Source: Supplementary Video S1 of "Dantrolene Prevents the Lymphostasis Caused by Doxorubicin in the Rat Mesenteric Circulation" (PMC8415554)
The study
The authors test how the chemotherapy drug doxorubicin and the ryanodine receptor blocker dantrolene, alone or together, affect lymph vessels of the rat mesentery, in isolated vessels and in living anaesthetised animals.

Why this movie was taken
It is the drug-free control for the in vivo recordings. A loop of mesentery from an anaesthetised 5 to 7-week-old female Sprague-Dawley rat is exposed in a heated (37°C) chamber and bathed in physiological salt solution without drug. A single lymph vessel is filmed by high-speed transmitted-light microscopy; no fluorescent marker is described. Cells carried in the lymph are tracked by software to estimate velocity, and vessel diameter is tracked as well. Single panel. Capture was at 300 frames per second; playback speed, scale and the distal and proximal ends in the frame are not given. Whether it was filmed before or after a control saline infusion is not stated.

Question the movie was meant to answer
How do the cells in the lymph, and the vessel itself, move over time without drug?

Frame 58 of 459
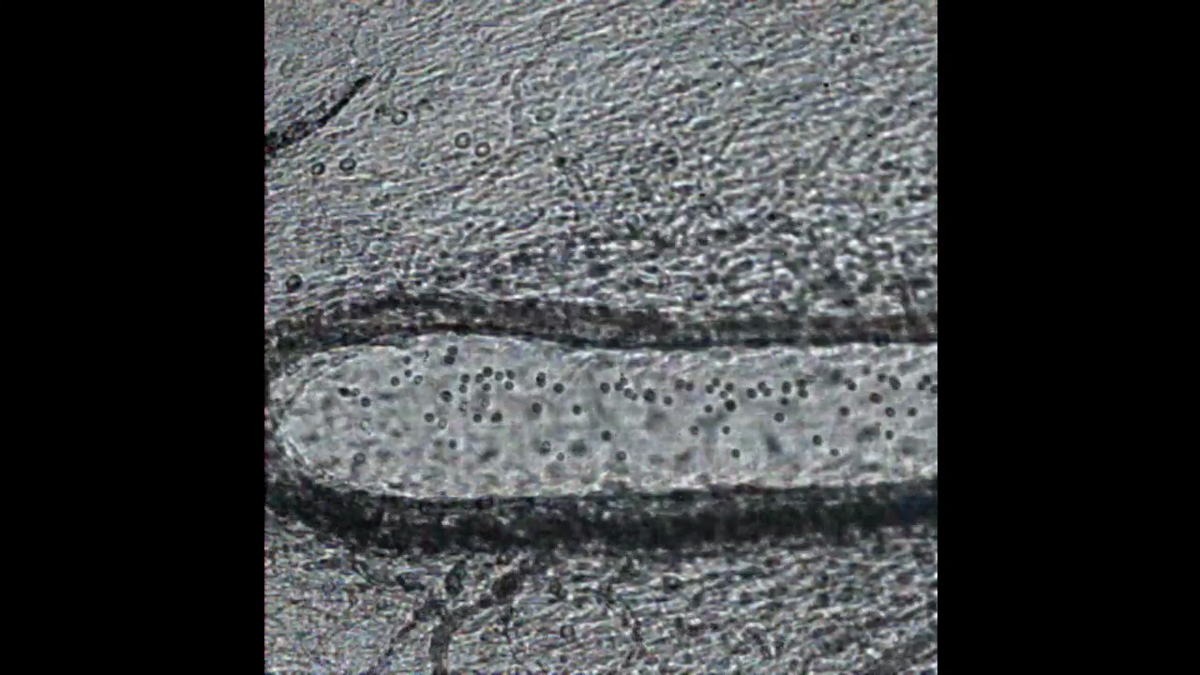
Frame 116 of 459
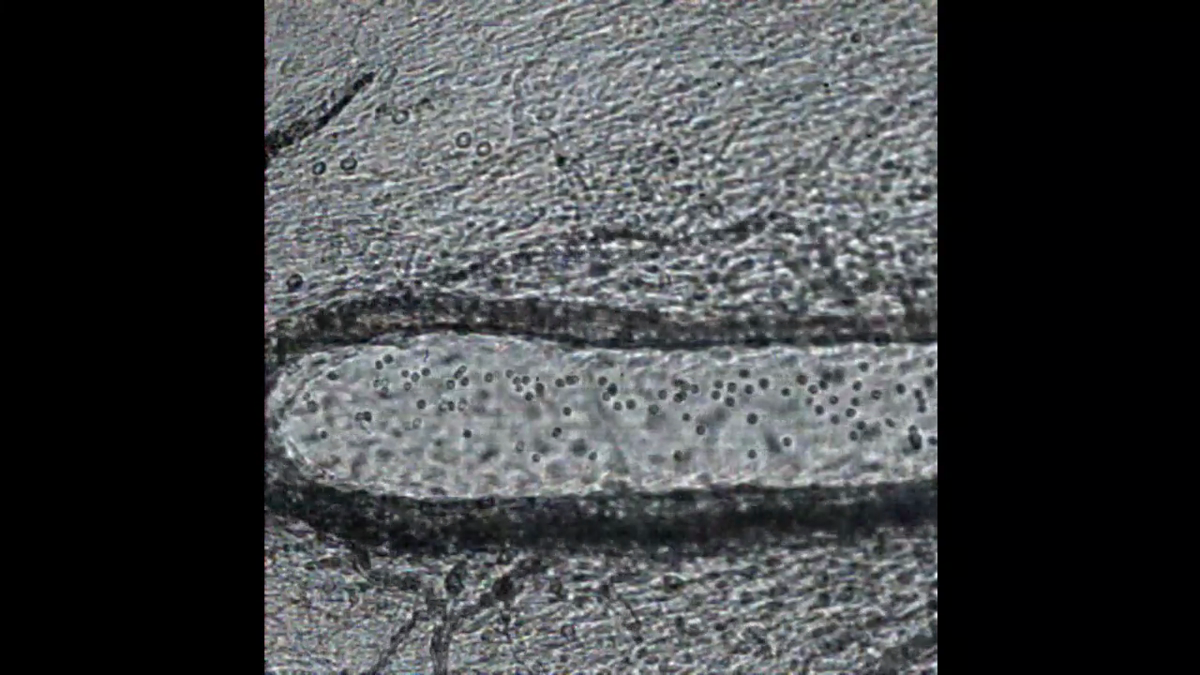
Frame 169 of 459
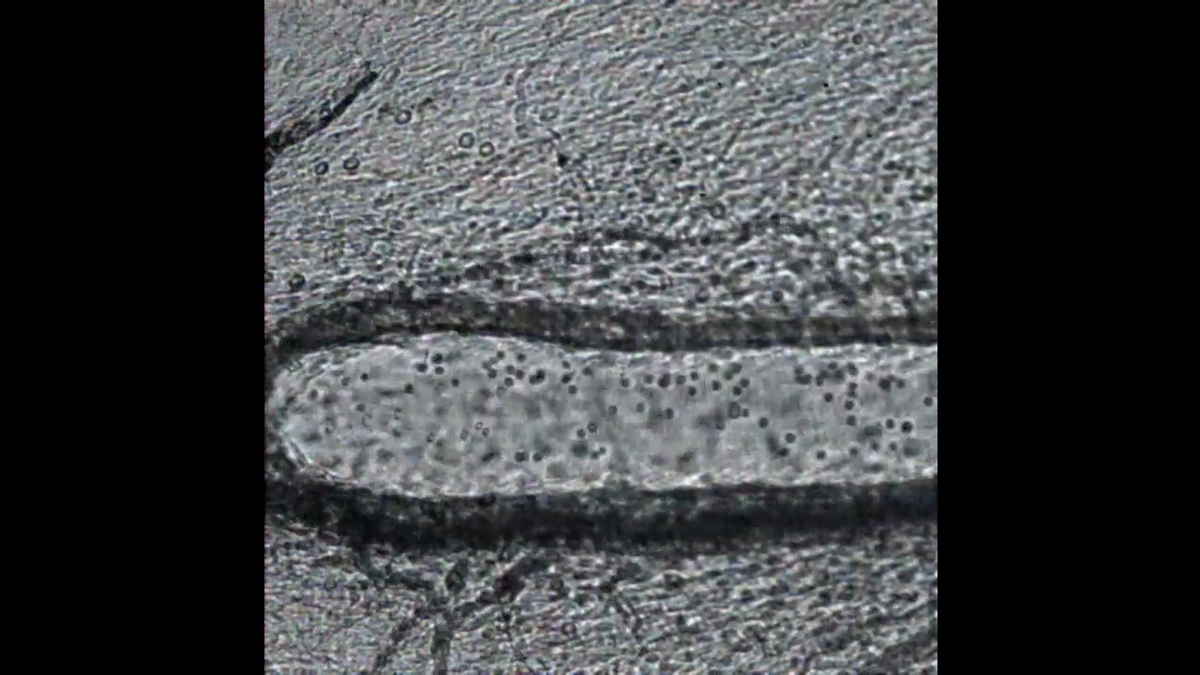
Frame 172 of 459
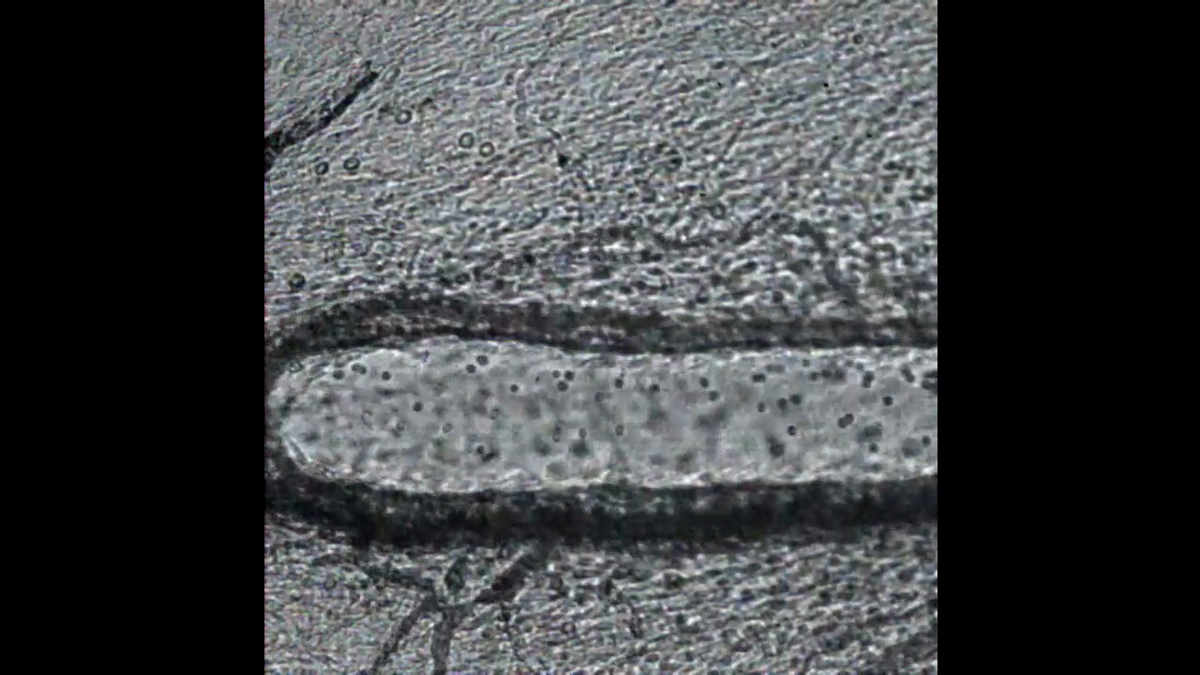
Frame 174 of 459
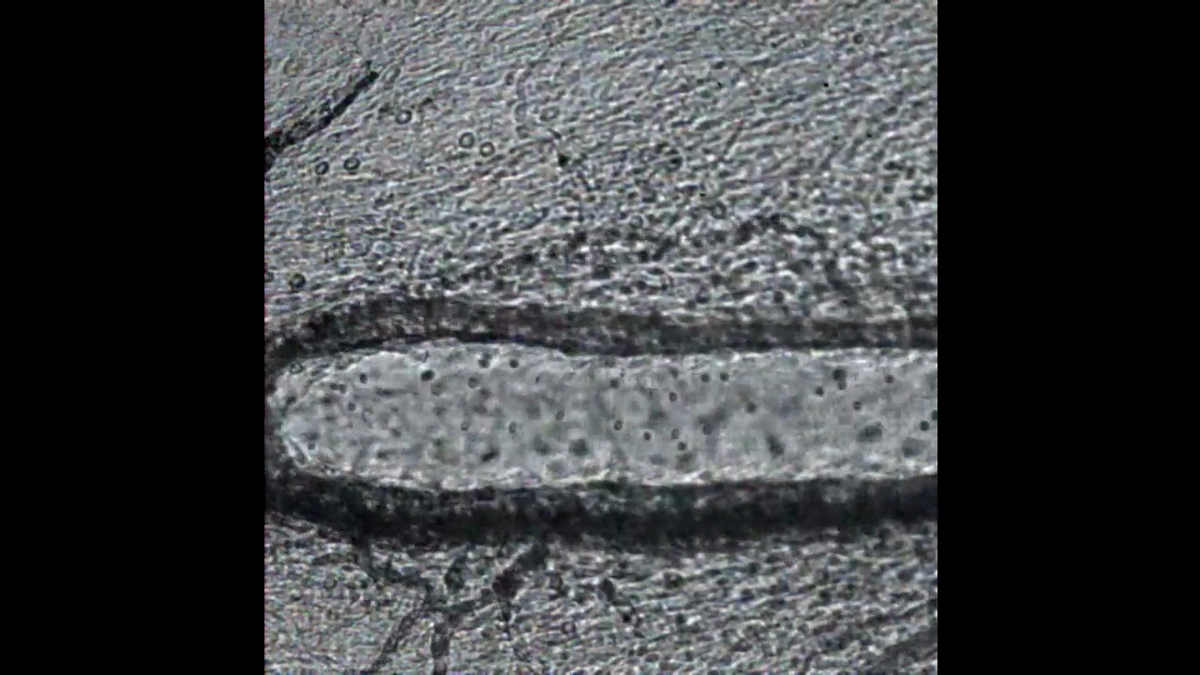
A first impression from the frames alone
Lymph crosses the rounded end both ways at rest, but backflow after the contraction stops short of it. Seen: during the quiet swings (about 20-155) cells near the rounded end move nearly as freely as cells further along. During the backflow of about 188-216 they hardly move, while the large dark cell mid-segment retreats by more than a lumen's width. By about 221 they set off outward again. Inference: a valve that is open at rest may close only after the beat, which would make 'away from the rounded end' the forward direction. Alternative: the local wall is still contracted and the widening further along takes up all the returning lymph, so no leaflet is needed. Known from other work: lymphatic valves can be biased open at rest.

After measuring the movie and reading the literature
Lymph reverses first at the rounded end
In the one filmed contraction of a drug-free rat lymph vessel, cells near the rounded end first slipped backward with all the others, then turned forward about ten frames before the cells further along, so the movie shows weak backflow and early refilling there rather than a passage that shuts.

The first reader proposed that lymph passes the rounded end freely at rest but that backflow after the contraction stops short of it, perhaps because a valve closes only after the beat. The direct test, seeing leaflets or the far side of the end, is impossible: the end lies at the image border.

The resting half holds. Cells at x 40-160 swing in step with the mid-segment, with amplitude ratios of 1.14-1.25, and traces vanish into the end and return.

The second half is partly wrong. Backflow does weaken toward the end: one cell retreats 164 px mid-segment, another only 57 at x about 264. But in frames 190-198, 5 of 5 tracks near the end also go backward, and one cell slips into the dark rim. Cells there then slow; in 205-210, 2 of 3 are still and 1 of 3 moves forward. In 210-216, 3 of 3 near-end tracks go forward while 23 of 23 tracks further along still go backward; by 216-221 all 21 go forward. So the end reverses first, by about ten frames. A passage shut throughout the backflow does not fit; a brief or leaky closure at 198-210 is not excluded, because near-end tracks are few or absent then.

Why does backflow weaken? The middle regains half its lost diameter by frame 199-201, the end only by 221-232. A budget with a sealed end gives retreats of similar size to the tracked cells over the whole period. Taken by shorter windows it is less kind: in 190-198 the wall is mostly still narrowing, so widening cannot account for that backflow. The leftover flux at the end is backward in 190-198 and forward in 205-216, agreeing in sign with the local cells, but it turns forward too early (198-204) and is several times too large in 216-221. I trust its sign only. Relaxation order as cause is therefore plausible but untested.

Repetition is against a general claim. In Video2, apparently the same vessel after doxorubicin, the middle again relaxes first in 2 of 2 beats, yet no backflow is found: 4 of 4 and 2 of 2 tracks run forward. The other two movies are not testable.

The paper's Figure 3A plots brief negative velocities in controls; nothing I read maps flow along the vessel or reports valve state. Relaxation drawing lymph through the inlet and open-biased valves allowing backflow are known. What is left is one control beat in which neighbouring lymph moved in opposite directions: a modest example of a known kind.

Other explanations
(a) A valve closing for the whole backflow (reader's inference): about 7%. For: small reflux, adjacent bulge like a valve sinus. Against: 5 of 5 near-end tracks backward in 190-198 and 3 of 3 forward in 210-216.
(b) Brief or leaky closure at about 198-210, after the first reflux: about 25%, compatible with early inflow afterwards. For: 2 of 3 near-end tracks still in 205-210, no tracks in 198-204, and a valve that closes after some reflux is ordinary. Against: no leaflet seen and cells only slow and turn smoothly.
(c) The still-contracted end adds resistance without a leaflet: about 50%, can coexist with the best explanation. For: the end narrows to about 70% of rest and recovers last. Resistance not measured.
(d) Local recirculation near the end with no net crossing: about 15%. For: only one focal depth and few tracks. Against: budget sign agrees with net crossing, and all 21 tracks are forward by 216-221.
(e) Drift, focus or false tracks: under 5%. Neighbouring regions move oppositely at once and cells are recognisable in successive frames.

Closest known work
Nearest, opened at passages: PMC5608746. It shows that expansion after contraction lowers pressure downstream of the inlet valve and draws lymph through it, with valves modelled as biased open. Same: inflow from the inlet side during relaxation. Differs: isolated vessels and model, outlet valve shut during suction; here lymph also returns from the other side, in a living animal. Left as new: opposite flow directions at one moment within one filmed stretch, with middle-first widening, in one beat.
PMC6650476 (opened at passages): model; valves biased open with significant backflow. This covers two-way passage through an open valve.
PMC8357335 (opened at passages): particle velocimetry in isolated rat mesenteric lymphatics; in vitro, pattern not found in passages read.
PMC10692214 (not opened): 1D model of contraction distributions.

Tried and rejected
Simple edge detection jumped near the end and was replaced by path-optimised edges. Early automatic tracks included wall texture and false links; counts in a check exclude tracks within 12 px of the wall edges and non-smooth tracks. The claim in my first draft that widening explains most of the fall was narrowed: it fails in 190-198. Video2 analyses with wrong rows or median window were redone. Motion during the contraction (about 165-186) is too fast to track. No leaflet was identified in crops. Searches did not return the classic rat valve-gating and lymphocyte-velocity papers, so they are not cited.

